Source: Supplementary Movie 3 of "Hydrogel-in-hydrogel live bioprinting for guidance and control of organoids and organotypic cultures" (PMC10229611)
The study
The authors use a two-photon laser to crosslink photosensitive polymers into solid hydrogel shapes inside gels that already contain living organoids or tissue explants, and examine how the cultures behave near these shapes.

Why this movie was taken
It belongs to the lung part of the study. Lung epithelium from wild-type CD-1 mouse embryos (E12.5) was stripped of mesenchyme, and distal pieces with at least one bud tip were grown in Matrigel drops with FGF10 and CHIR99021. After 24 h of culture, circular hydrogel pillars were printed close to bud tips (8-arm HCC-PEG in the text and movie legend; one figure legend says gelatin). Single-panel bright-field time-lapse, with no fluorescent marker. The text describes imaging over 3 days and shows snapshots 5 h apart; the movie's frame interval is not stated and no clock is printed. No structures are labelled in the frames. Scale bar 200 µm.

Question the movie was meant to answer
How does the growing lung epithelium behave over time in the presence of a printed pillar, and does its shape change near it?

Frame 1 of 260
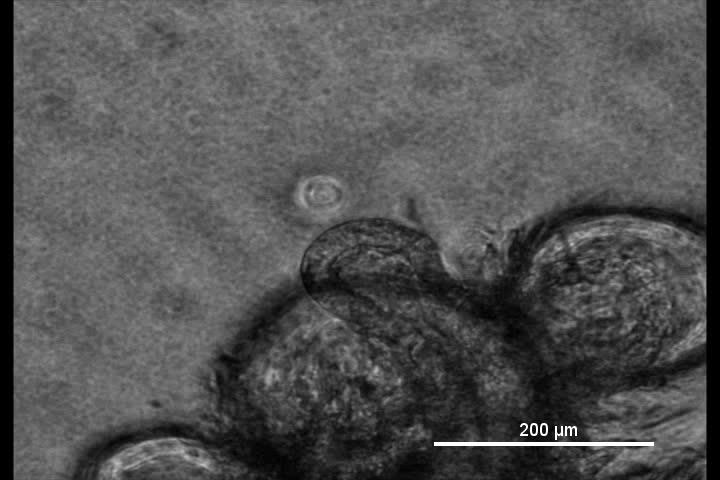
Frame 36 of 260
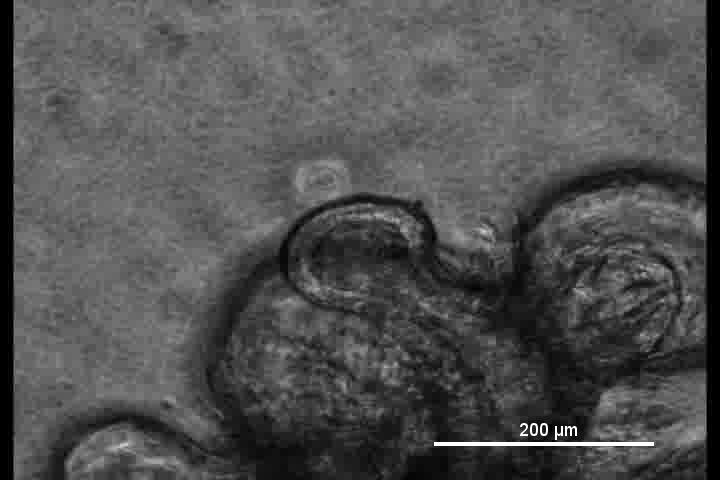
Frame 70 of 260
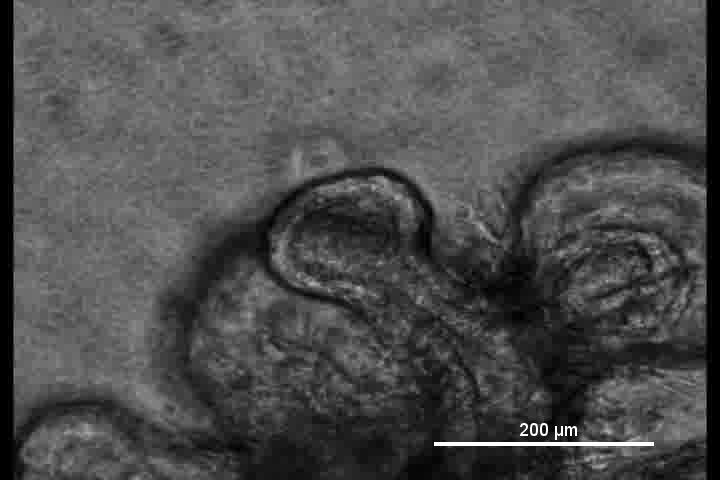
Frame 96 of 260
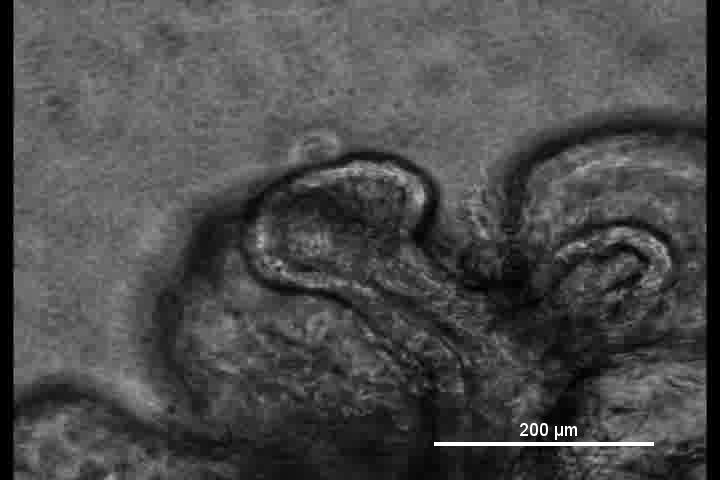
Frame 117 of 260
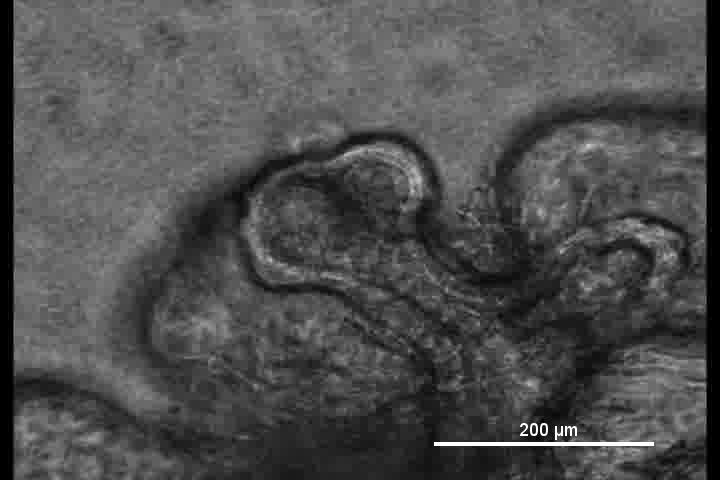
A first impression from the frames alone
The pillar's displacement slows almost to zero as the cleft forms. Frames: the disc moves away from the explant from the start. By eye it moves fastest around frames 36-70, slows through frames 96-117, and is almost still from about frame 138, although both lobes keep advancing. Inference: the tissue may switch from pushing one broad front against the pillar to growing around it. The fold could relieve the push, or the pillar could reach an elastic limit and only then force the fold. These two orders of cause differ, and the background reports neither pillar motion nor its arrest.

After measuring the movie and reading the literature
Lung bud pushes pillar, slowing as cleft forms
In the one available movie, a growing mouse lung bud pushes a printed gel pillar farther than the pillar's own width, and the pillar slows to about a quarter of its starting speed while the bud tip beside it keeps growing; the cause of the slowing cannot be told from the movie.

What cannot be tested comes first. There is one lung time-lapse, with no force, stiffness or depth information, so the timing below is one pillar of one and its cause is open.

The first reader saw the printed pillar move away from a lung bud and nearly stop as a cleft formed. The motion is real. Matrigel texture stays within 2 px vertically, whereas the pillar's far edge travels about 52 µm by frame 138, more than the pillar's own diameter.

The slowing is also real. Six patch choices give about 4.3 µm/h at first, 5.5-6.2 at frames 36-53, 2-3.3 over frames 53-117, and about 1 thereafter. Time is inferred from Fig. 5d. The free lobe tip keeps to about 5.7 µm/h except for slowing at frames 117-138, so neither the method nor the explant as a whole explains the decline. The reader's timing was nearly right; the pillar does not quite stop, and part of the apparent standstill in the edge track is compression-block locking.

The order of events is mixed. The facing wall flattens at frames 29-55; the pillar then slows; the wall becomes concave at about frames 96-107; a second slowing follows at about 117-126. A single-break fit places the change at frames 82-89 with intervals reaching 102, which touches the onset of concavity. Slowing therefore probably precedes concavity but not all change of shape.

My preferred account, about even odds, is growth against a compliant rod that leans and resists more, holding back the facing wall while the flanks continue. In two fixed lung stacks, 4 of 4 pillars are not upright, and Supplementary Fig. 7 shows the same drift with depth. Against it, the pillar moves while a gap is still visible, and flattening and the second slowing both fit the reader's idea that reshaping relieves the push. A wall that slows by its own programme and carries the pillar also remains possible.

Fig. 5d shows the pillar outline shifting by decreasing amounts, but I found no text mentioning it; deformation is described only for tumour organoids. Growing spheroids bending pillars is established (PMC6532909). What remains new is one example in a branching lung epithelium. Its use is a caution: this pillar was a moving obstacle, which the bifurcation-angle plot in Fig. 5e does not show.

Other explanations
(a) Reshaping relieves the push (the reader's switch), about 20%. For: flattening precedes the first slowing and an open 9 µm notch precedes the second (frames 117-126). Against: the first slowing comes while the wall is still slightly convex; the wall facing the pillar slows with it.
(b) The wall slows by its own programme (intrinsic bifurcation, loss of tip identity; Sox9 falls at the cleft, Fig. 5g) and carries the pillar passively, about 20%. Authors report 9 of 9 contacted tips splitting, which favours a pillar role, but no matched no-pillar timing exists.
(c) Optical: tilt, focus or occlusion makes the visible section lag, about 10% as the whole account. For: late occlusion, stage shift at frames 12-36, block locking. Against: slowing is already measured at 53-70 with most of the ring visible, and six patch choices agree.
(d) Uniform stage drift: excluded.

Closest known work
Nearest opened: PMC6532909 (passages): growing tumour spheroids bend PDMS pillars; deflection depends on stiffness and force rises with growth. Same: tissue growth deflects a pillar. Left as new: a branching lung epithelium, a hydrogel pillar inside Matrigel, and slowing of the pillar around cleft formation, in one example.
PMC10229611 (source, opened): same movie; motion visible in Fig. 5d but unmeasured; pillar deformation described for tumour organoids.
PMC10112963 (abstract only): mammary cells slow locally at a nascent bifurcation cleft, no obstacle.
PMC10300433 (abstract only): local repression of cell cycle and motility in mammary tip bifurcation, no pillar.
PMC8026475 (abstract only): mesenchyme-free fetal lung culture, no pillar.

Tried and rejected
My first report said speed was level to frame 53; a lagged patch track with six choices of patch instead shows a peak at 36-53, so that correction of the reader is withdrawn. I also claimed slowing precedes cleft formation outright; the wall-shape measure shows flattening comes earlier, so this is narrowed to concavity. Ridge tracking jumped between diffraction rings and was discarded. Phase correlation failed on a software argument. Edge tracking used hand-read starting positions; moving the patch by 5 px either way left the slowing in place. Convex-hull depth gives spurious values at frames 36, 70 and 109. Patches of tissue shift about 2 px at frame 117 while Matrigel does not, too little to explain the whole slowing.

